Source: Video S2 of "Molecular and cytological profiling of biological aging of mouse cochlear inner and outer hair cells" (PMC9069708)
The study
The authors compare inner and outer hair cells isolated from the cochleae of young and aged CBA/J mice, using RNA sequencing, imaging and electrophysiology.

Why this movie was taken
It illustrates a step of the cell-isolation method. The organ of Corti was treated with collagenase IV and triturated, and the cells were placed in L-15 medium in a small chamber on an inverted microscope with a video camera. Glass pipettes about 30 µm in diameter were held on micromanipulators and connected to a micrometer-driven syringe that gives positive or negative pressure. The image is a single greyscale transmitted-light view with no fluorescent marker. Mouse age and hair cell type (inner or outer) are not stated for this movie, nor are frame interval, playback speed or scale bar. The black side bars are not part of the field.

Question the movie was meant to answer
How do the pipette and any cells in the field move relative to each other, and what happens at the pipette tip?

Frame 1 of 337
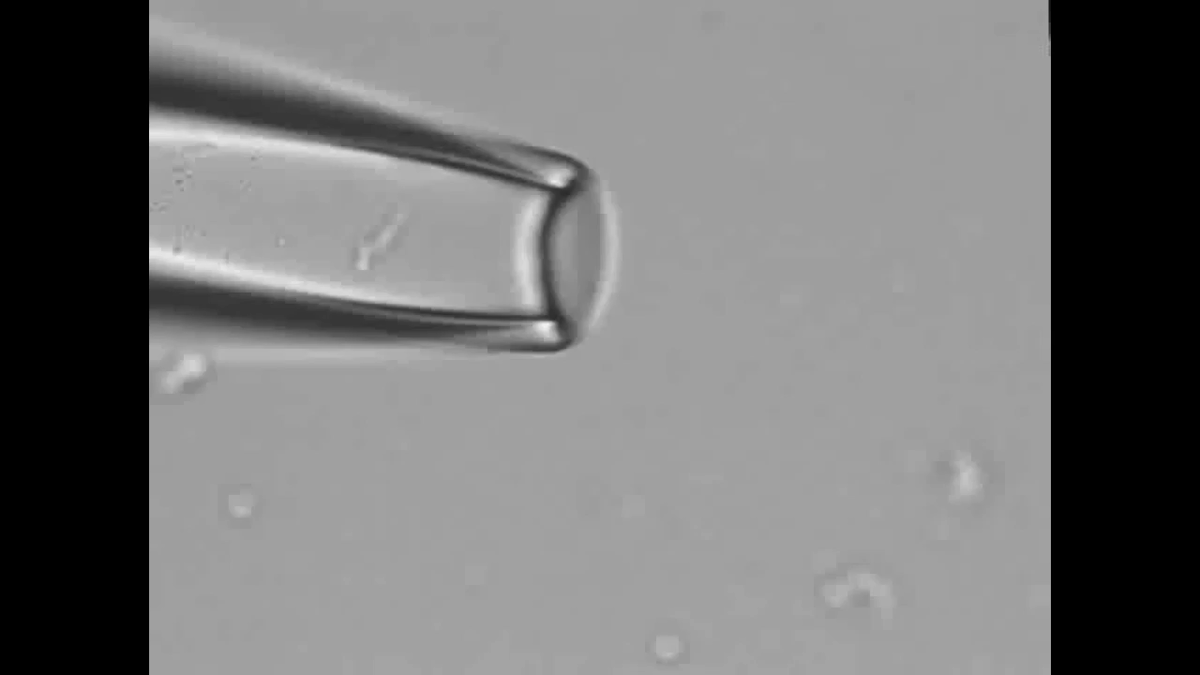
Hair cells are the mechanoreceptors of the cochlea. In the intact organ of Corti, deflection of their apical stereocilia opens transduction channels. Inner hair cells then drive the auditory nerve, while outer hair cells change length through the motor protein prestin and amplify the sound-evoked vibration. Here collagenase IV and trituration have broken that epithelium apart, so any surviving cell lies loose in L-15, free of supporting cells and nerve endings. The experiment needs pure inner or outer hair cells for RNA sequencing, and each cell is recognised by shape and moved individually with gentle pressure through a wide pipette. The movie tests that handling step rather than hearing or ageing directly.

At the start, no clearly identifiable hair cell sits at the open pipette mouth. A slender, rod-like body with one brighter end lies within the outline of the barrel. It could be a hair cell already drawn in, probably an outer one if so, but it looks thin against the roughly 30 µm pipette, and no hair bundle or nucleus is resolved; it could also be debris, inside the glass or beneath it. Small rounded and curved bodies outside are probably dissociation fragments. A single frame cannot show whether fluid is being drawn in or expelled.

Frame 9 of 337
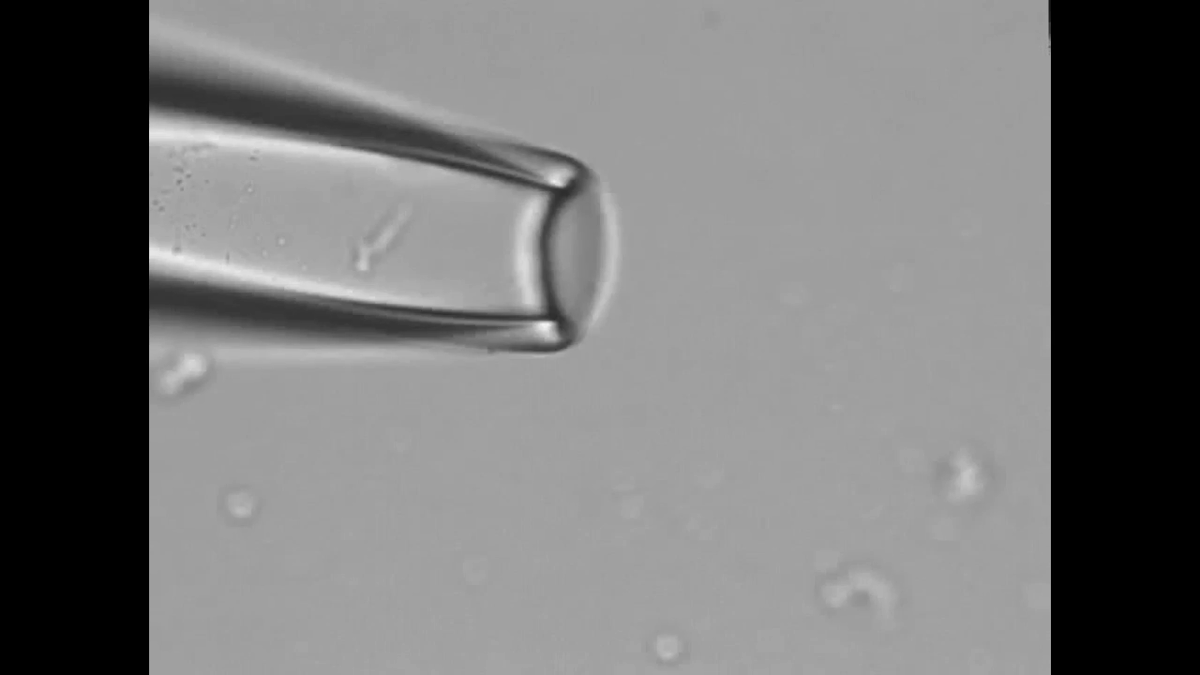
No hair cell has yet appeared at the mouth, and whether the fluid there is still or flowing cannot be told. The rod-like body and the fragments outside keep their places exactly, but the only change over this interval is that the picture's coding sharpens, as if one camera image were being repeated. Their stillness is therefore not evidence that syringe pressure is balanced.

The rod now shows a straight shaft with a short, brighter end set at an angle. An elongated shaft would suit an outer hair cell, but if the mouth is about 30 µm across, the rod is roughly 15 µm long and only about 3 µm wide, thinner than expected for one. It could be debris inside the lumen, on the glass or on the floor below, and its identity stays open.

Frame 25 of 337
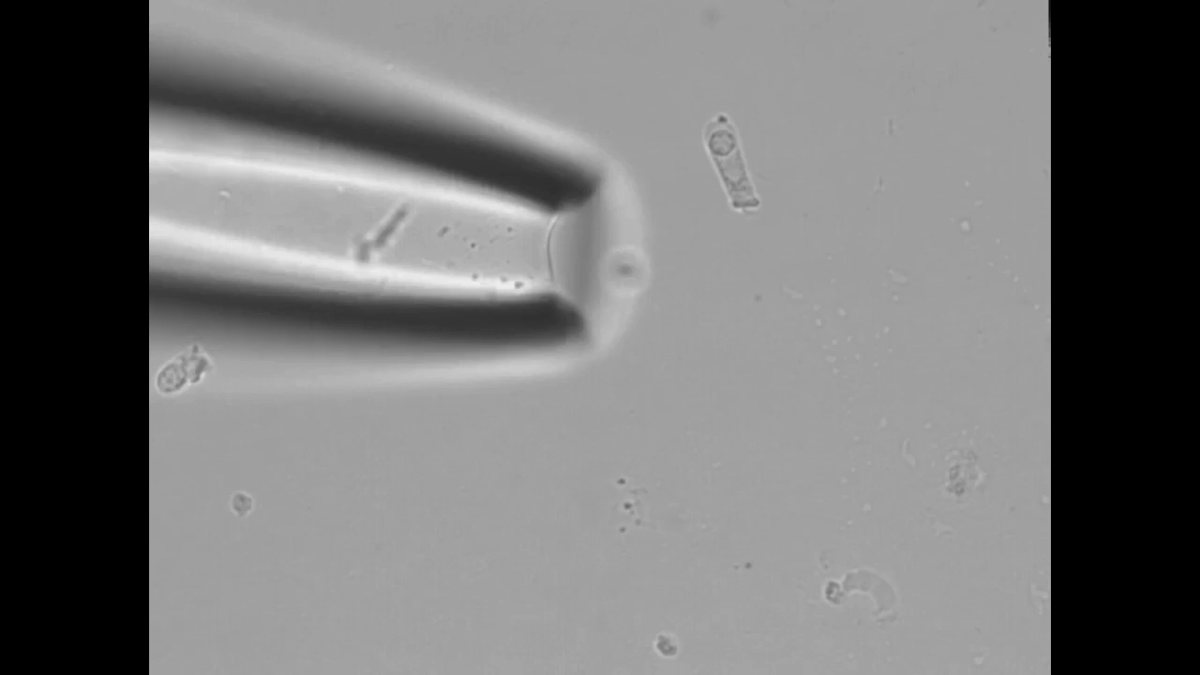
An isolated hair cell, almost certainly an outer one, now lies on the chamber floor beyond the pipette mouth. Its straight cylindrical body, round nucleus near one end and flat opposite end fit an outer hair cell with a basal nucleus and apical cuticular plate; inner hair cells are typically flask-shaped with a more central nucleus. If the mouth is about 30 µm, the cell is roughly 20 µm long and 7 µm wide. The intact outline and unswollen shape suggest the cell survived dissociation, though not that it still works.

Focus has dropped to the floor, but other floor fragments were already visible as blurs when this cell was not, so it is a new arrival. Its arrival was not recorded: it may have been expelled by gentle positive pressure, or carried in by fluid from outside the field. A blurred round body at the mouth lies at another height and may be a second cell. The rod keeps its place as the focus changes, but unlike the floor fragments it does not become crisp, so it is probably not at floor level.

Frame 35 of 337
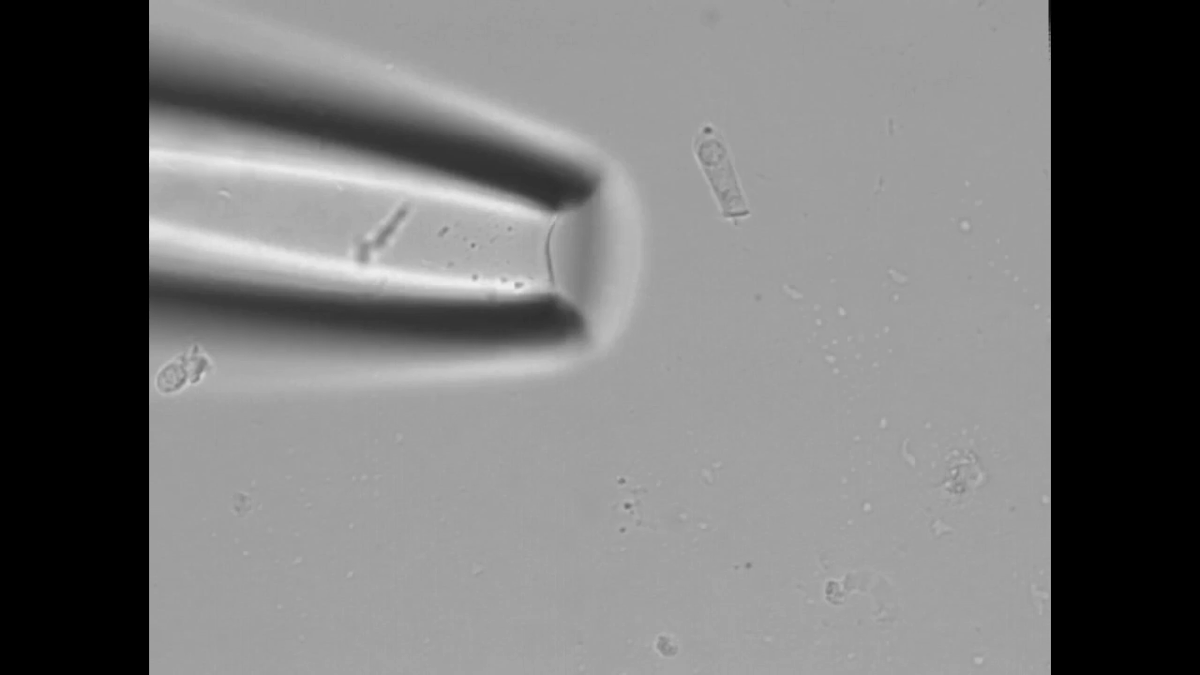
The outer hair cell is loose and is carried about 3–4 µm toward the pipette mouth, as a passive passenger in the fluid, while the pipette, rod and floor fragments keep their places. Stage movement therefore cannot explain the shift. Slight suction would, although a drift of the bath fluid is possible. The picture is refreshed only once over this interval, so the cell's earlier stillness and the apparent suddenness of the shift are probably repeats of one image, and its speed is unknown. The blurred round body at the mouth has gone by the same new image, perhaps drawn inside or swept away.

The cell keeps its length, tilt and basal nucleus as it moves, so this is transport rather than prestin-driven shortening. A small dark particle at its basal end travels with it, probably adherent debris or a remnant of a nerve contact. A fine process now shows beyond the flat opposite end, probably the hair bundle on the cuticular plate, which supports the apex–base reading.

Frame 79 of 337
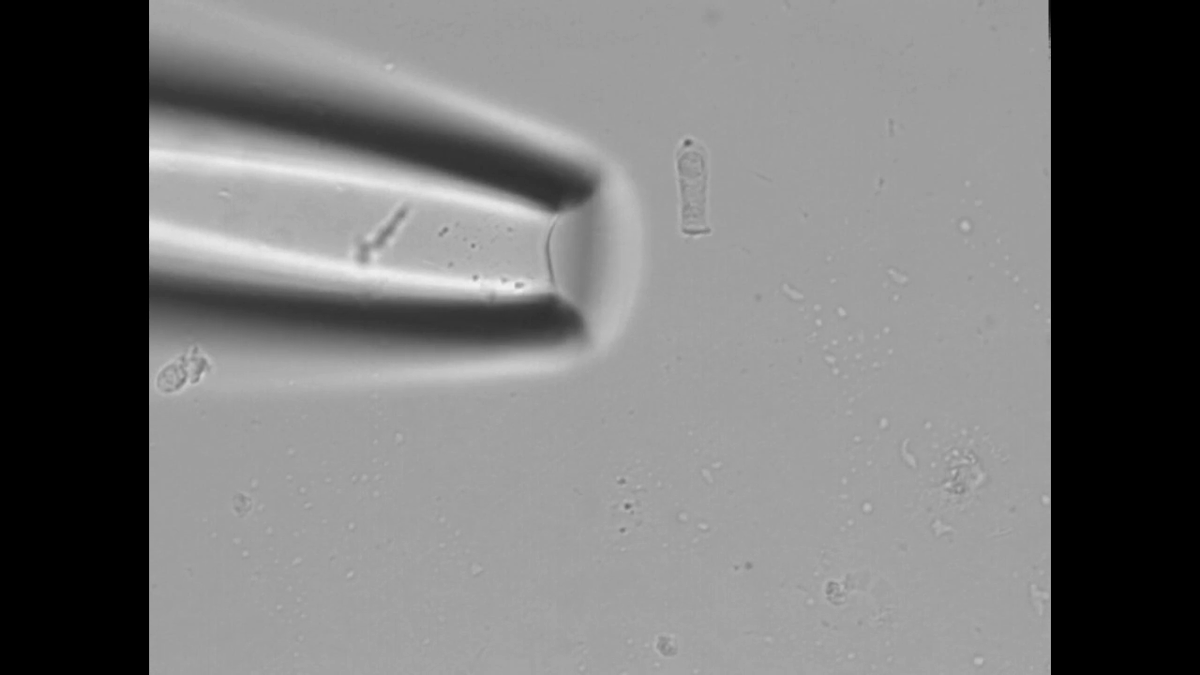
Suction is probably now drawing the outer hair cell toward the pipette, and the flow turns the cell as it carries it. Each successive image of the cell lies a little nearer the mouth; the apical end shifts by 1–2 µm per image at first, then by about 6 µm in the last one. The cell's middle covers about 7 µm in all, while the pipette and the floor debris stay still. The cell is therefore free of the floor, whereas those fragments are probably stuck to it.

Its apical end, which lies closer to the mouth, travels about twice as far as the nucleus-bearing basal end, so the long axis swings round by nearly 20°. Inflow strengthens steeply near an opening, which would pull the nearer end harder. The larger last shift could come from this gradient, from stronger suction, from release of a weak adhesion, or simply from a longer gap between images.

The cell keeps its length, straight shaft, basal nucleus and attached particle. It seems undamaged by the flow, with no sign of motility or swelling. This directed drift strengthens the suction reading of the earlier shift.

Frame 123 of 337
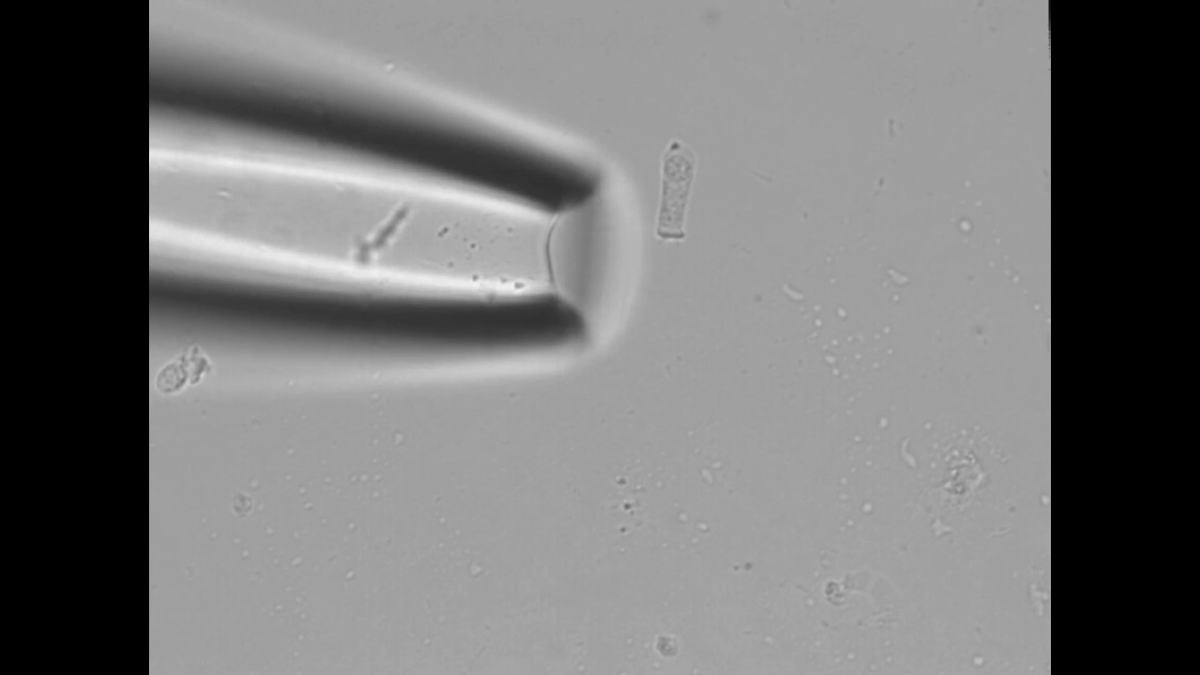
The outer hair cell keeps drifting toward the mouth in small, fairly even shifts, and no distinct pulse of suction is visible. Each successive image places it 1–2 µm farther along, after the larger shift just before. That slowing, while the cell is nearer the opening, is not what the flow gradient alone predicts under constant suction. The operator may have eased the syringe pressure, the cell may have dragged on the floor, or the images may be unevenly spaced in time. The cell's stillness at the end of the interval is a repeated image and does not show that it stopped.

The apical end moves roughly 5 µm and the nucleus-bearing base about 3 µm, turning the long axis by about 7–10°. The apical end again leads, as expected for the end nearer the opening; drag on the basal particle might also hold the base back.

The cell keeps its length and straight sides, with no sign of swelling or contraction. Its nucleus and cytoplasm look more granular, which could simply reflect a slight roll or height change rather than damage.

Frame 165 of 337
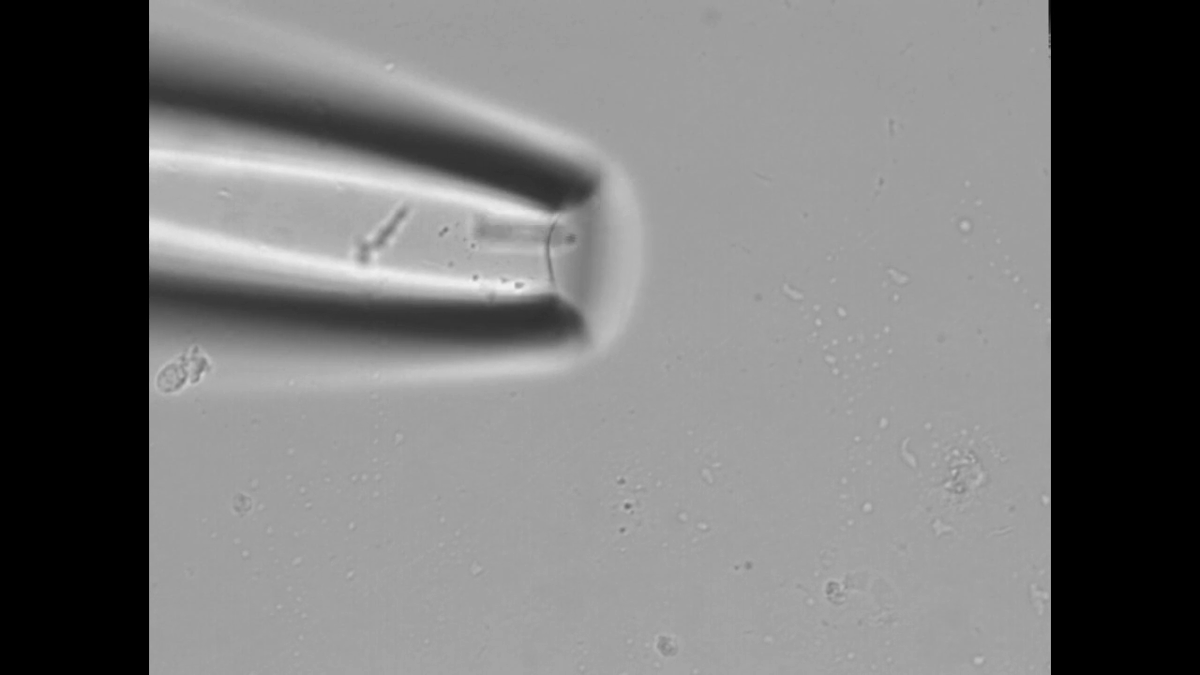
Suction captures the outer hair cell: it enters the pipette apical end first, its base still at the rim. The cell is nearer the lumen in each successive image, and none shows it pausing once the approach quickens. The apical end barely shifts at first, then advances by about 10, 6 and 8 µm, and finally by about 20 µm in the last image. The large final advance fits flow converging on the opening or a turn of the syringe; with unknown time between images, steady and pulsed suction cannot be separated.

The leading apex is drawn in ahead of the base, swinging the cell by nearly 90° until it lies along the barrel, as a rigid rod would in streaming fluid. The cell blurs while floor debris stays sharp, so it has probably been lifted into the lumen. The rod and specks within the barrel outline remain still, so they are not carried by the flow.

The cell keeps its length and attached basal particle, with no obvious rupture. Its granularity fades as it leaves focus, so that earlier change was probably optical. Membrane integrity and function remain untested.

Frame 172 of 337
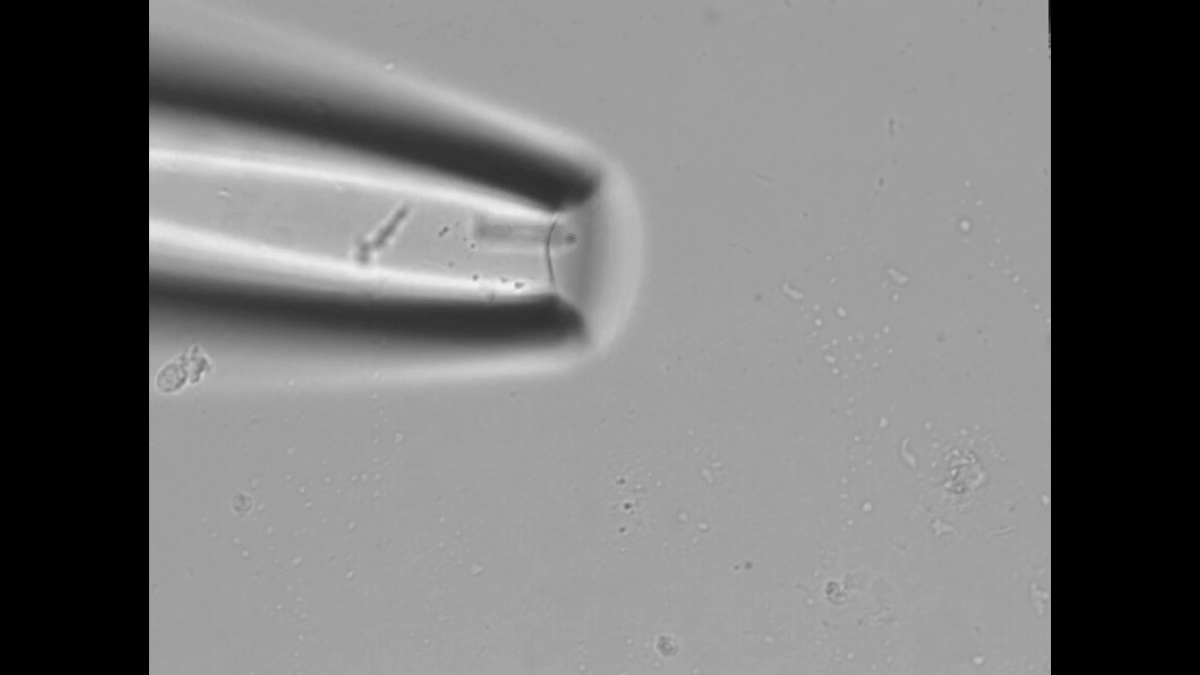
The outer hair cell is seen across the pipette mouth, its apex in the lumen and its base with the attached particle still at the rim. No new camera image appears in this interval, so its apparent stillness is not evidence that the flow has stopped, that the operator has balanced the pressure, or that the cell has stuck to the glass.

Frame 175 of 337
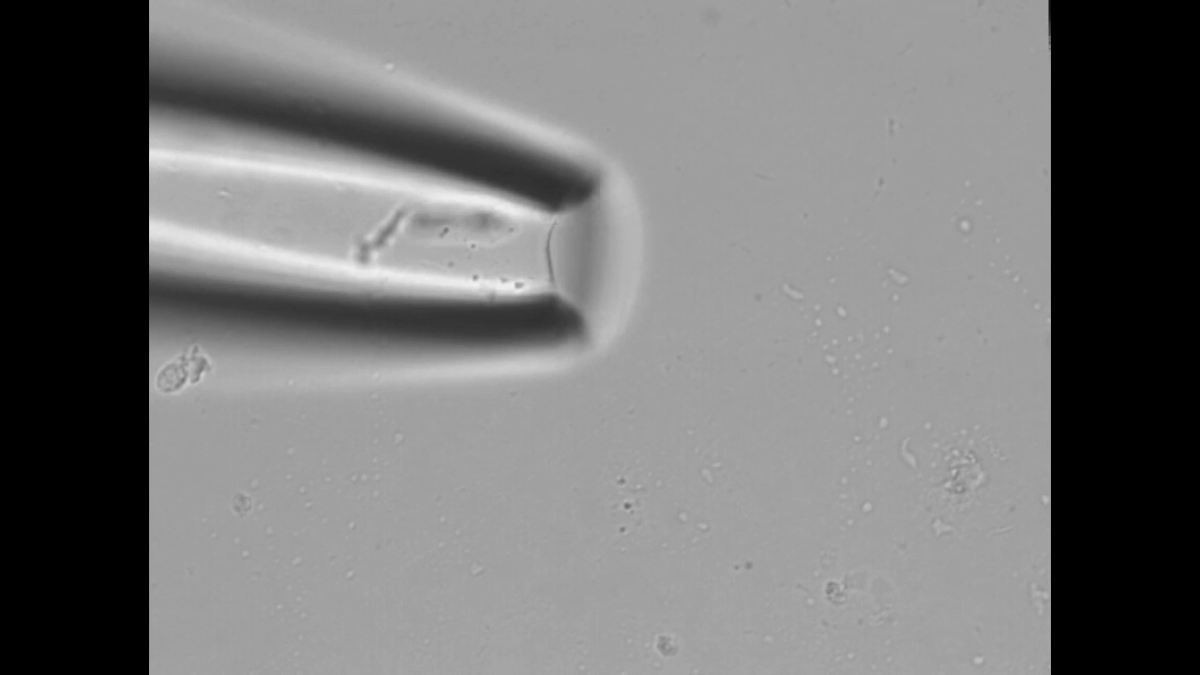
Suction carries the outer hair cell fully into the pipette, so it has now been captured. The new image shows the whole cell about 14 µm farther up the barrel, its base and attached particle past the mouth. Apex and base have advanced nearly equally, as expected for a rod already aligned with the flow. This continues the inward course of the earlier images; whether the movement was abrupt cannot be told, because nothing is recorded between the two images.

The cell also lies slightly closer to one wall. Its apex reaches the end of the rod without displacing it, so the rod is fixed in place or lies at another height. The cell's length is nearly unchanged, and a darker patch near the base is probably the nucleus, so no rupture or contraction is evident, although blur limits that judgement.

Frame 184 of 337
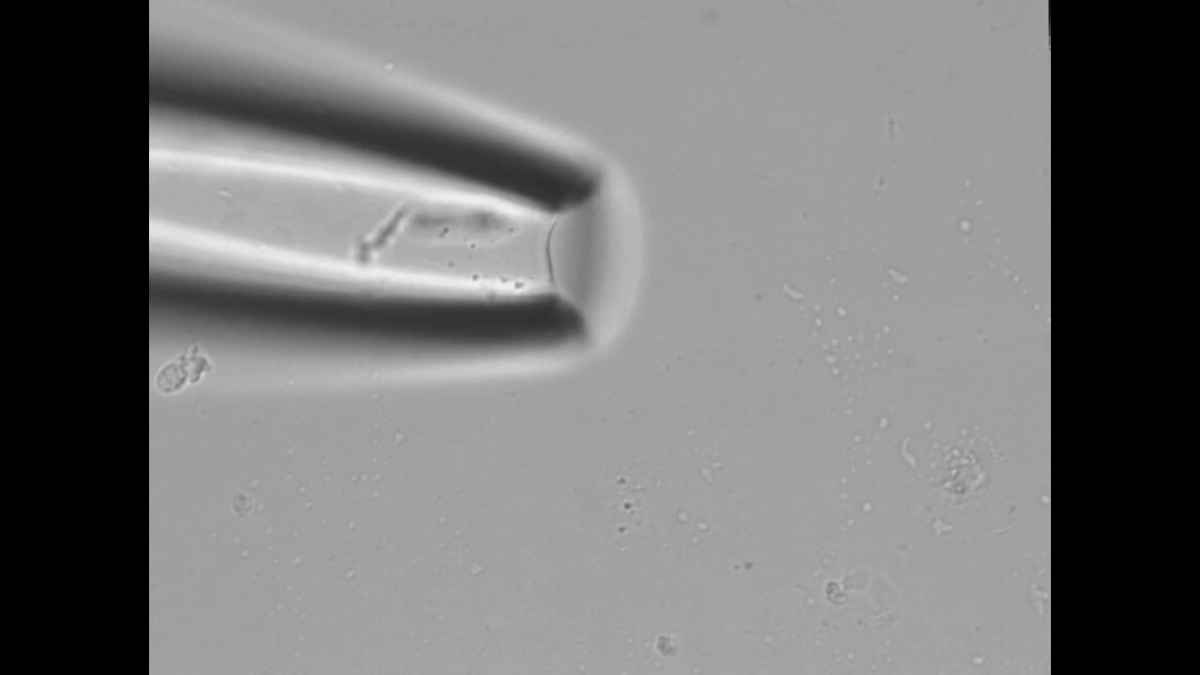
The captured outer hair cell is shown just inside the pipette, with the darker patch near its base, probably the nucleus, and no sign of swelling, collapse or prestin-driven shortening. The same camera image persists through the interval, so the lack of movement says nothing about flow in the lumen, sticking to the wall or settling.

